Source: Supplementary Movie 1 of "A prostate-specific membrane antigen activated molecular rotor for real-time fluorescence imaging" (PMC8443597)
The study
The authors make small fluorescent probes that target prostate-specific membrane antigen (PSMA), a transmembrane protein found on most prostate cancers. Each probe joins a PSMA inhibitor to a molecular rotor, a dye designed to be dim when free to twist and brighter when its rotation is restricted, as when held by a protein. They test the probes on purified protein, cultured cells, patient tissue and mice.

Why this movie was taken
It is the condition without any inhibitor, for comparison with movies of cells pretreated with an endocytosis inhibitor or a competing PSMA inhibitor. Live human prostate cancer cells (LNCaP, high PSMA) are filmed by confocal microscopy at 37 °C, without washing, in medium containing 10 µM of the probe ODAP-490. Imaging began as soon as the probe medium was added. Red is ODAP-490; blue is Hoechst 33342 (nuclei). Single panel, one frame every 3 min for 2 h; the printed clock reads hours:minutes:seconds. No scale bar is visible in the first and last frames.

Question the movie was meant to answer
Does the red probe signal in or on the cells change over 2 h, and if so, when and where?

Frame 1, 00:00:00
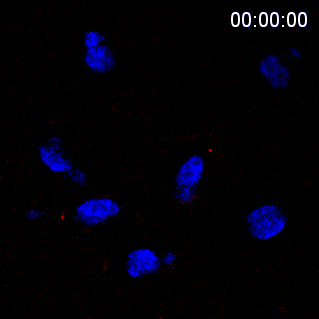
These are LNCaP prostate cancer cells, which carry PSMA in the plasma membrane with its enzyme pocket facing the medium. From other work, PSMA is drawn into clathrin-coated pits and endosomes (PMC3686812), and bound ligands can speed its uptake. The inhibitor arm of ODAP-490 should dock in that pocket, where the protein would hinder the rotor's twisting, so the dye emits instead of losing its energy to motion. With no blocker present, the experiment asks whether the probe lights up at the surface, moves inside, and accumulates.

At time zero the cells have barely activated the probe. Hoechst marks seven main nuclei, but ODAP-490 outlines no complete cell. The medium gives only a very faint glow, either because free probe rotates and stays dim or because it has not yet fully mixed in; the cells exclude even that glow, so little probe is inside them. Only scattered specks, a few brighter points and a faint dotted trace between cells stand out; the trace may be a cell edge, but membranes are unlabelled. Most nuclei have a smaller Hoechst-positive body beside them. The upper-left cell's is as bright as its nucleus and could be a nuclear lobe or micronucleus; the others measured are about half as bright as their nuclei or less, and may be dye held in perinuclear vesicles. This frame cannot settle it, and it serves as the baseline.

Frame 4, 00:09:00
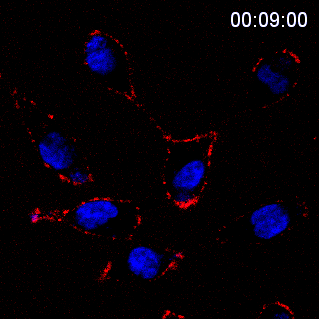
The LNCaP cells have bound and activated the probe at their surface. ODAP-490 traces most cell edges by 3 min and strengthens little after that, as expected if PSMA is already exposed on the membrane and 10 µM probe fills its pockets quickly; specificity depends on the blocked-cell movies. The dotted trace at time zero now proves to be the central cell's edge, so binding had begun there.

Most of the cytoplasm and the nuclei stay dark, so the probe has not simply diffused in. The rim is beaded and uneven: strong at cell poles and along thin processes, weak around one cell, probably reflecting PSMA density, membrane folding or the optical slice. The thick polar patch beside the central cell's small Hoechst body could be ruffled membrane or the first endosomes. Another Hoechst body sits at a process tip, overlapping ODAP-490, which favours dye-holding vesicles over a nuclear lobe there.

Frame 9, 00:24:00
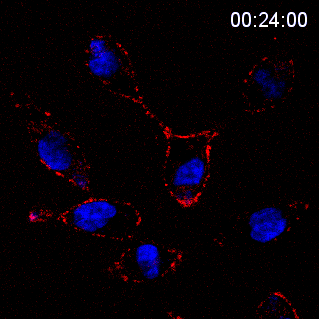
The LNCaP cells have probably begun to take PSMA-bound probe inside while keeping a labelled surface. The left-hand cell starts first: fine ODAP-490 puncta appear in its trailing cytoplasm, behind the nucleus, by about 15 min. From about 18 min puncta also appear in the central cell between its nucleus and the polar patch, and by 24 min they surround its small Hoechst body; similar puncta gather at the corresponding body in the left-hand cell and in the upper-right cell. This delay after surface labelling fits endocytosis and sorting toward a juxtanuclear compartment; in other work, internalised PSMA reaches recycling endosomes (PMC3686812). Discrete puncta, while most cytoplasm stays dark, argue against free diffusion. Around the fainter Hoechst bodies they favour vesicle clusters over nuclear lobes, since Hoechst, a weak base, can collect in acidic vesicles.

The central cell's rim persists, probably because unwashed probe labels PSMA still at or returning to the surface. In the upper-right cell the rim weakens as puncta appear, but its nuclear Hoechst falls to about two thirds or less over the same minutes, so a focal shift probably explains much of that loss.

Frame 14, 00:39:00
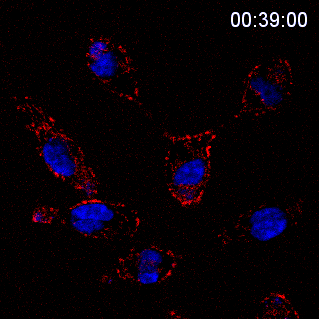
The LNCaP cells are now steadily internalising probe-bound PSMA, and they differ in how much they have accumulated. The left-hand cell leads: its ODAP-490 label doubles over these 15 min as puncta fill the cytoplasm on both sides of its nucleus. In the central cell, puncta thicken around the small Hoechst body and begin to appear on the nucleus's other side, tripling its internal label while its beaded rim stays almost as bright and complete. Uptake is therefore still matched by PSMA returning to, or remaining at, the surface there. The upper-left cell's Hoechst body now overlaps puncta too. The right-hand cell stays weak, probably with less PSMA in this plane.

The lower-middle cell's nucleus has narrowed into two Hoechst-bright ends joined by a dim waist, with ODAP-490 puncta over the waist from about 27 min. A lobed nucleus turning or shifting through the optical slice would look like this, with perinuclear vesicles lying in its groove.

The upper-right cell shows a clear rim again alongside its internal puncta, so its earlier weakening was probably focal rather than depletion. The labelled strand between the upper-left and central cells fades from 33 min and is nearly gone by 39 min, through retraction or movement out of the optical slice.

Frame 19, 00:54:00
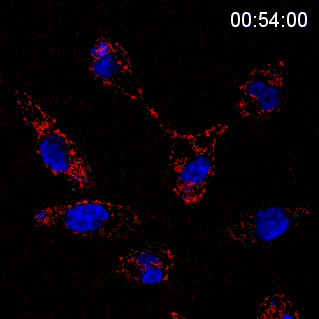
The LNCaP cells are shifting the balance of activated ODAP-490 from surface to interior, as continued uptake of PSMA would do. The left-hand cell still leads, its puncta packing tightly on both sides of the nucleus, most clearly from 48 min. In the central cell, puncta spread to the far side of the nucleus and its internal label nearly doubles, while from 48 min the rim dims by about a quarter and the thick lateral stretch thins; the upper-right cell likewise loses its clear outline and holds mostly clustered puncta. Internalisation may now outpace PSMA's return to the membrane, though focal drift could contribute to the rim loss. The right-hand cell remains weak.

The upper-left cell's Hoechst body gains stronger ODAP-490 overlap, fitting probe delivery to vesicles beside or over it. The cell below the left-hand one shortens its process: the Hoechst body at the tip comes about a quarter to a third closer to the nucleus, and puncta fill the stretch between, so this body rides in cytoplasm that can be drawn in.

The strand between the upper-left and central cells returns from 42 min and is nearly continuous by 51 to 54, so its earlier fading was probably movement out of the optical slice, not lasting retraction. A beaded strand between the central and upper-right cells also becomes clearer from 48 min.

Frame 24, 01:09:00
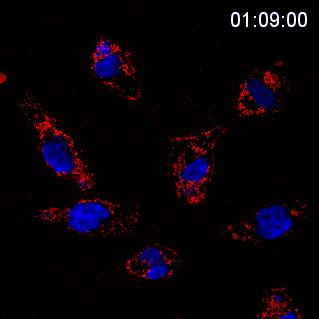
The LNCaP cells continue to hold activated probe inside, and the clearest change is its concentration next to the nucleus in the upper-right cell. There, scattered ODAP-490 puncta gather from 57 min into a dense juxtanuclear cluster by 69 min, and the cell's label rises about 1.8-fold, as expected if endosomes carrying PSMA converge on a recycling or lysosomal compartment; without an organelle marker, its identity is a guess. On the nucleus's other side, label borders a dark area, and a similar dark pocket is outlined in the lower-middle cell by 60 min. These could be vacuoles or simply cytoplasm without labelled vesicles.

The left-hand cell changes little, so its uptake may be nearing balance with recycling or loss. Beyond its trailing process, a small labelled patch enters the field from about 60 min; it could be the far end of that process or part of another cell. The right-hand cell gains a few coarser puncta but remains weak, so the cells still differ.

The strand between the upper-left and central cells thins from 57 min, breaks into isolated beads and is no longer detected by 69 min, leaving the upper-left cell with a closed, pointed end. Since it has already faded and returned once, this frame cannot separate retraction from movement out of the slice.

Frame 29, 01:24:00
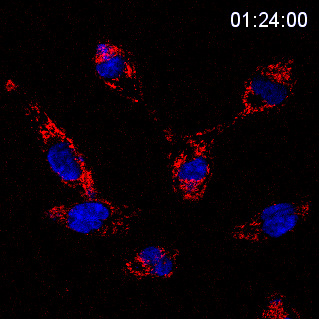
The LNCaP cells are still adding activated probe to their interiors, so uptake has not levelled off: summed ODAP-490 label rises by about a quarter over these 15 min. In the left-hand cell, puncta merge into a dense band between the nucleus and the process tip, which weakens my earlier suggestion that uptake there was nearing balance. In the upper-left cell, label thickens between its nucleus and Hoechst body, and in the lower-middle cell it gathers against the nucleus. Continued PSMA endocytosis and vesicle traffic toward the nucleus would explain this, although no organelle marker shows where the probe ends up. The upper-right cell's compact cluster spreads into a broader cap, while the dark pocket on the nucleus's other side persists; a stable vacuole, or another structure that excludes labelled vesicles, would fit.

The left-hand cell advances until its tip abuts the cell below, from about 72 to 75 min. The beaded strand between the upper-right and central cells thickens to almost span the gap by 81 min. Faint beads also reappear between the upper-left and central cells, so that thin connection has probably not been lost.

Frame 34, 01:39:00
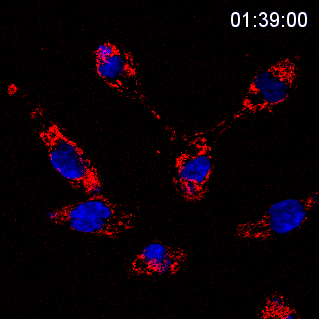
The LNCaP cells are still gaining activated probe: summed ODAP-490 label rises by nearly a quarter over these 15 min, with the largest step near 90 min, while the medium's glow stays flat. All cells except the central one contribute clearly, including the upper-right and upper-left cells and the lagging right-hand cell. Continued endocytosis of probe-bound PSMA would do this, though a small focal change could add to the step. The left-hand cell keeps its label tightly packed against the nucleus, while its rear pulls in: a small patch in the trailing process and the patch farther out both shift slightly toward the cell body. Rear contraction could carry vesicles along and add to the crowding.

The lower-middle cell rearranges most. One of its two Hoechst-positive lobes dims from about 93 min as ODAP-490 puncta come to lie over it, while the other rounds up. The nucleus has probably tilted, bringing perinuclear vesicles into the slice; overlap need not mean nuclear entry.

The right-hand cell shifts outward and shows a Hoechst body along its outer process, far from the nucleus, again favouring dye-holding vesicles.

The beaded strand between the upper-left and central cells returns from 93 min and is clearest at 99 min, as expected of a connection moving in and out of the optical slice.

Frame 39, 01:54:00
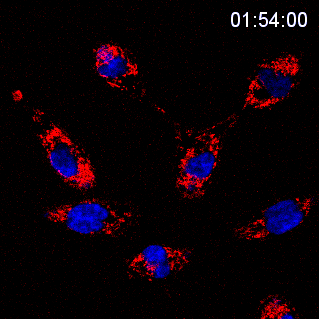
The LNCaP cells have largely settled into a state where activated probe sits in juxtanuclear clusters, with redistribution more evident than net gain: summed ODAP-490 label rises only about 5% from 99 to 114 min and is nearly flat after about 102. In the upper-right cell, ODAP-490 remains packed in a cap at the outer pole, while label borders the persistent dark pocket. In the central cell, puncta thicken between the nucleus and its small Hoechst body. Uptake, recycling and dye loss may be nearly balanced, but display saturation in the densest clusters, bleaching or limited dye activation could also hide continuing uptake; the left-hand and upper-right cells still gain some label. The medium stays dark, so unbound probe still contributes little light.

The left-hand cell draws back from the cell below, opening a gap by 108 min, so their contact, about half an hour long, was not a lasting junction. Its labelled vesicles stay dense at that end, and the outlying patch behind it moves inward faster from about 105 min.

In the lower-middle cell, the dimmed nuclear lobe reappears, joined to the first, with puncta at their junction. This supports tilting or focal change over nuclear entry or loss of DNA. The strand from the upper-left cell to the central cell fades again after 99 min, whereas the one from the upper-right cell persists.

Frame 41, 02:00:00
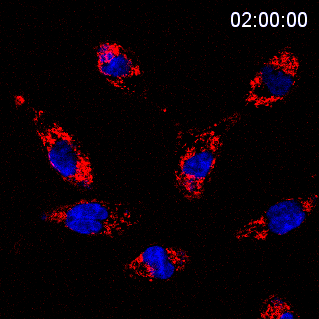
The LNCaP cells end with activated ODAP-490 mostly inside, clustered around the nucleus, and little net change over these last 6 min. Over the whole film, the probe lit the surface within minutes, appeared as internal puncta from about 15 to 18 min and built up unevenly between cells until about 102 min. That order fits PSMA binding followed by endocytosis. In the paper's film of cells given the PSMA inhibitor ZJ-43, with a similar early medium glow, rims are mostly missing, yet perinuclear label still builds to about a quarter of this film's. The surface signal is thus probably mostly PSMA-dependent, while part of the internal signal may come from incomplete blocking or another uptake route. Label now looks saturated in the densest clusters, so slow further gain could go unseen.

Vesicles keep shuffling locally. In the upper-left cell, Hoechst and ODAP-490 form adjoining patches within the small body; this body began as bright with Hoechst as the nucleus, so a nuclear lobe or micronucleus overlain by labelled vesicles remains as likely as a cluster of compartments. The left-hand cell's trailing patch moves toward the cell body, consistent with continued rear retraction.

In the lower-middle cell, the narrow waist between nuclear lobes broadens as the overlying puncta thin out, strengthening the case for one lobed nucleus tilting through the optical slice.

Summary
LNCaP cells display PSMA on their plasma membrane. ODAP-490 probably docks in its outward-facing pocket, where restricted twisting would make the rotor emit; the unwashed medium stays nearly dark throughout, and cells at first exclude even its faint glow. At time zero the probe lights only specks and a faint trace of the central cell's edge. By 3 to 9 min it outlines most cells while their interiors stay mostly dark. From about 15 to 18 min, puncta appear inside the left-hand and central cells, and by 24 min they surround small juxtanuclear Hoechst bodies in several cells. The central cell's rim holds while its interior fills, then weakens from 48 min; by 69 min the upper-right cell has gathered a dense cluster. Label keeps building until about 102 min, rising by about a quarter in each of the intervals 69 to 84 and 84 to 99 min. After that redistribution outweighs visible gain, and the cells end with mostly internal, perinuclear label. This sequence fits PSMA binding, endocytosis and traffic toward recycling endosomes, as known from other work (PMC3686812), or perhaps lysosomes, but no organelle marker identifies the compartment here.

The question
Yes, probe signal changes strongly. It rises first at the cell surface (0 versus 3 to 9 min), then appears inside as puncta (15 to 24 min), and becomes mainly cytoplasmic and perinuclear by 54 to 69 min, with summed label about three times its 9 min level by 102 min and little gain after. Nuclei stay largely unlabelled; occasional overlap probably comes from vesicles above or below them. The right-hand cell lags but also gains label. The movie answers when and where clearly, but how much only partly: focus shifts, saturation and possible bleaching limit the late plateau. The paper's two inhibitor movies help but do not settle the cause. With the competing inhibitor ZJ-43 and a similar early medium glow, bright label is about an eighth as strong at 9 min, so the rims probably depend largely on PSMA. Yet label there grows about sixfold and ends perinuclear, at about a quarter of this film's level, so blocking is incomplete or some uptake needs no PSMA. With chlorpromazine (CPZ), meant to block endocytosis, both rims and internal label are weak, but that film also lacks the medium's glow, so its display or settings differ and it cannot separate lost uptake from lost detection.

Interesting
1. Small Hoechst bodies exist before uptake, and ODAP-490 later gathers around or over several. They may be acidic vesicle clusters that receive internalised probe. Moderately sure that those far from nuclei are not nuclear lobes, since one is drawn inward as its process shortens; the upper-left cell's body is as bright as its nucleus and may well be a lobe or micronucleus. Test with LysoTracker, LAMP1 or Rab11 markers, a DNA-specific label, and bafilomycin.

2. Cell rims weaken from about 48 min although probe remains in the medium. Ligand-driven uptake may outpace PSMA's return to the surface, lowering its surface density. Low to moderate confidence, because focus varies. Test with z-stacks, a membrane marker, and surface PSMA measured with a non-competing antibody.

3. An outlying patch enters the field behind the left-hand cell at about 60 min, keeps pace with the cell's drift, then closes on it from about 105 min. It could be a process tip still tethered by thin membrane, a shed fragment, or part of another cell; moving with the cell favours a tether. Low confidence. Test with a membrane dye, 3D imaging and a wider field.

